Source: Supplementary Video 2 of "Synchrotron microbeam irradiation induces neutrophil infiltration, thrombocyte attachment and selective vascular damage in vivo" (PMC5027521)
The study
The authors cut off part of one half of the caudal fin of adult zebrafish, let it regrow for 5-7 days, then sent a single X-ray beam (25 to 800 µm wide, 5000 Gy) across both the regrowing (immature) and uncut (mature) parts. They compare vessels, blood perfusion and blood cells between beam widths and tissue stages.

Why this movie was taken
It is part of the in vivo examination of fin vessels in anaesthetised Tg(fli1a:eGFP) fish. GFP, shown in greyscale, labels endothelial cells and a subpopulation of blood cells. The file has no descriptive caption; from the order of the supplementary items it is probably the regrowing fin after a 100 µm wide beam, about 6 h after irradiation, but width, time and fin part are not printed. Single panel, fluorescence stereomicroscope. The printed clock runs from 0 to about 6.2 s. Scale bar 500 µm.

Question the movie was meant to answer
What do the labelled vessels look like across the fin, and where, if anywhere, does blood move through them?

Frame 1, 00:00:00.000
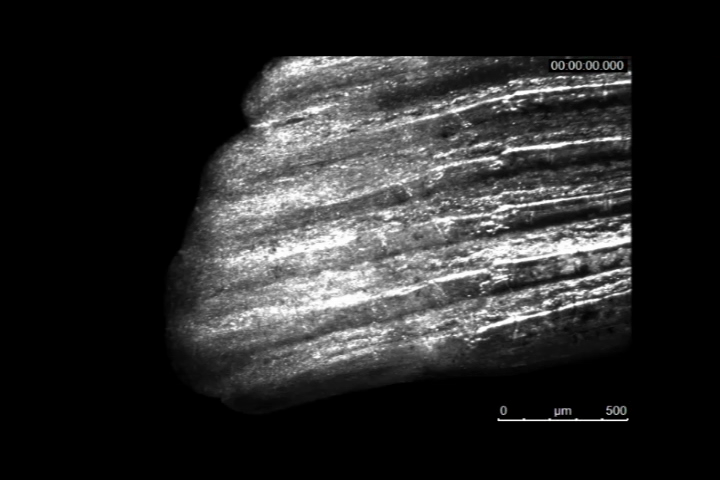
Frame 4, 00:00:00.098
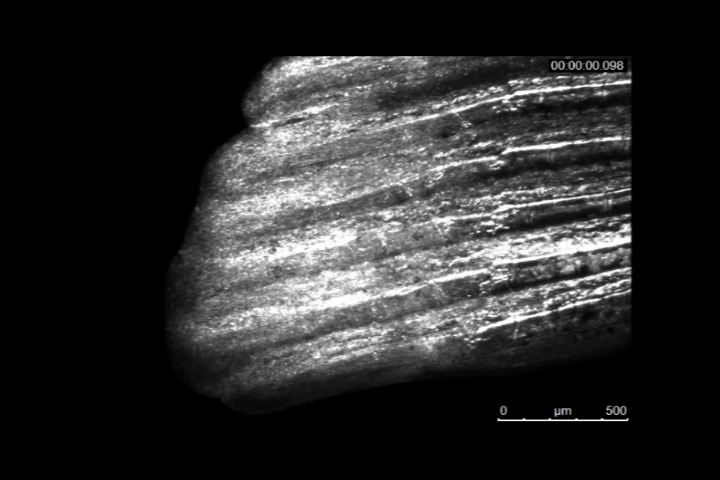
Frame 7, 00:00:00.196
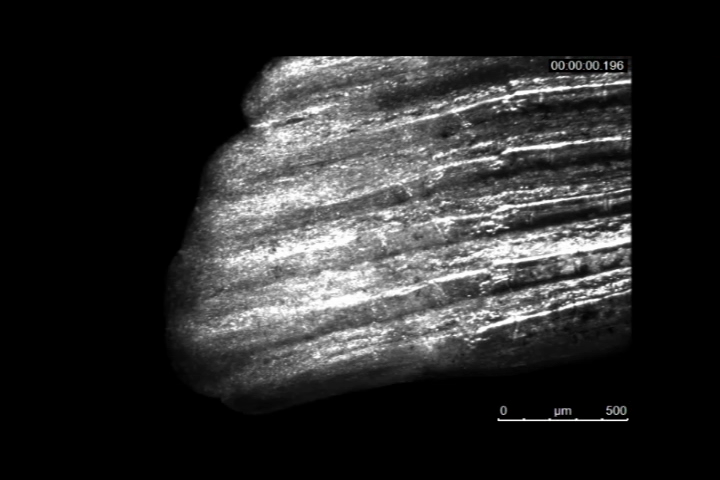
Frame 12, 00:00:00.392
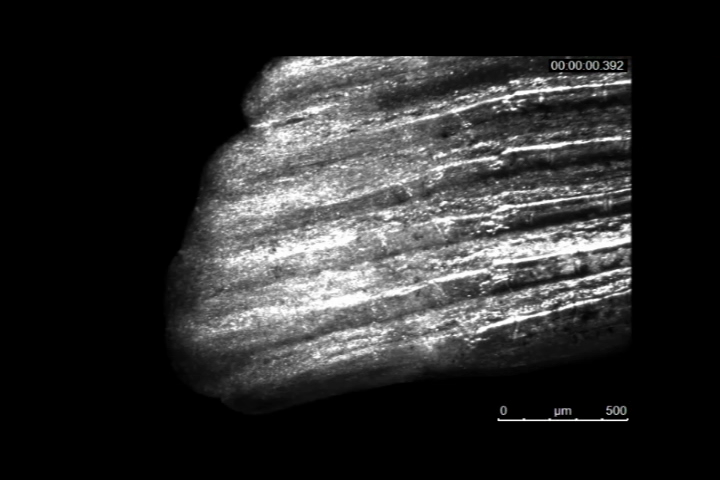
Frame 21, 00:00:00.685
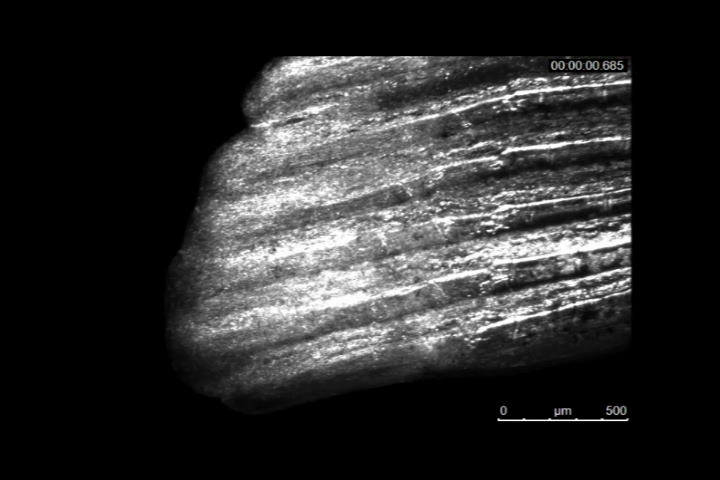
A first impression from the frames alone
Blood flow ends at one sharp, nearly straight front across neighbouring rays. In the frames, grain in the channels beside several rays keeps moving on the body side. Within less than 0.1 mm it gives way to speckle that keeps its pattern for the whole 6.2 s. The changeover sits at nearly the same level on independent rays and does not shift. Separate clots or random immaturity should give a ragged limit, ray by ray. A shared level points to something applied across the fin, and the narrow X-ray beam crossing immature vessels is the likeliest candidate (inference). Beam position, width and time are not printed, and no unirradiated regenerate is shown, so a natural arterio-venous turning level remains possible.

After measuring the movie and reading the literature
Blood flow stops at the X-ray line
In one regrowing zebrafish fin hit by one thin X-ray beam, moving blood in all six vessel channels measured stops at one shared straight line close to the beam track, as the source paper already reports for this very movie.

The first reader saw correctly, in one fin. Moving blood fills the body-side vessels and then stops at one nearly straight level, in 6 of 6 channels measured, not only the upper four. Motion falls 12-20 fold, at positions that spread by 31 µm over almost a millimetre of fin, or about 7 µm around a slightly tilted line. The level holds for 6 s in five channels; the sixth, cut by the picture edge, could not be placed at the end. Slow creep in one channel and a few specks make the tip nearly, not wholly, still.

What could not be tested comes first for the cause: there is no view before irradiation, no sham movie, and no recorded beam position beyond a drawn overlay.

Imaging does not explain the front. At equal brightness the tip changes about twenty times less than the body side, and contrast drifts slowly where motion changes abruptly.

In 5 of 5 rays the wide vessels carry blood body-ward from near the front, and faster further away, in both halves of the movie. Blood therefore seems to turn back close to the front. The links themselves were not resolved, and arterial speeds were too poorly measured to use.

The beam is the best cause. The supplement prints a frame of this movie, labelled immature, 100 µm, 6 h, and states that vessels are discontinued and perfusion beyond is defective. The front is 5-35 µm body-ward of the drawn beam. Controls keep about 94% of rays perfused against 13.47% after this beam, and the mature half still flows past its beam.

Some evidence pulls the other way. In the mature panel a faint haze band lies about 0.15 mm from the drawn beam, so the overlay may be loose, and I found no beam imprint in this movie. The distal front of normal regenerates is hardly perfused. In three rays the front keeps a roughly constant distance from the vessel steps, as a natural level might. It does not keep a constant distance from the tip, which is 0.9-1.0 mm away.

So the finding is real and its cause well supported, but it is what the authors made the movie to show. Whether clots or cut vessels stop the blood in this fin is not shown by the movie. Chick-membrane papers also describe perfusion lost in the beam path. What remains new is a ruler: the straightness of the front and the venous speed profile, from one fish.

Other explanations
1. Natural turning level or immature unperfused tip. For: the distal front of a normal 5-day regenerate is 'hardly perfused' (PMC4780710); front-step distance is within 50 µm for 3 rays. Against: controls about 94% of rays perfused to the tip and back; about 0.9-1.0 mm of tissue beyond the front; front not at constant distance from the tip. About 5%.
2. Focus, brightness or haze. For: tip half is brighter and hazier. Against: equal-brightness comparison and abrupt change; streaks start at the front. About 2%.
3. Clots ray by ray. May be part of the mechanism (adherent cells in SI 4); alone it does not give a shared straight level. Not separable from cut vessels at this resolution.
4. Duplicate frames, splice, drift: both halves share the frames, drift at most 0.1 px. Under 1%.

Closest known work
PMC5027521 (source, opened): nearest; same movie, same conclusion. Left as new: only the measured straightness and the venous speed profile.
PMC8123803 (opened at passages): cites chick-membrane work with loss of perfusion limited to the microbeam path at 6 h; its own 75 Gy exposure kept perfusion. Differs: a mesh that can be bypassed.
PMC11894116 (opened at passages): minibeams in chick membrane stop perfusion in the beam path by 2 h, with platelets and red cells congested. Differs in dose, tissue, geometry.
PMC4780710 (opened at passages): normal regenerate; proximal regions perfused, distal front hardly perfused.
PMC11021487 (abstract opening only): flow redistribution after laser ablation of microvessels.

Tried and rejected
Tested duplicates, drift, brightness-matched noise, contrast gradient and movement of the front. First pass on Video 3 was spoiled by stage jumps and title frames and redone in three still segments. No beam imprint in this movie, only a gradual brightness change. The step fit failed in R1 and R5, so the tilt of the cut line is not used. Thin-artery speeds are weakly correlated and probably undersampled (R1 about 275-450 µm/s tip-ward, r 0.22-0.60; R3 and R4 give inconsistent signs) and are not relied on. The first venous speed run had a poor fit near the front in R5 (r 0.19) and was repeated in halves. Six searches gave no other report of this front.

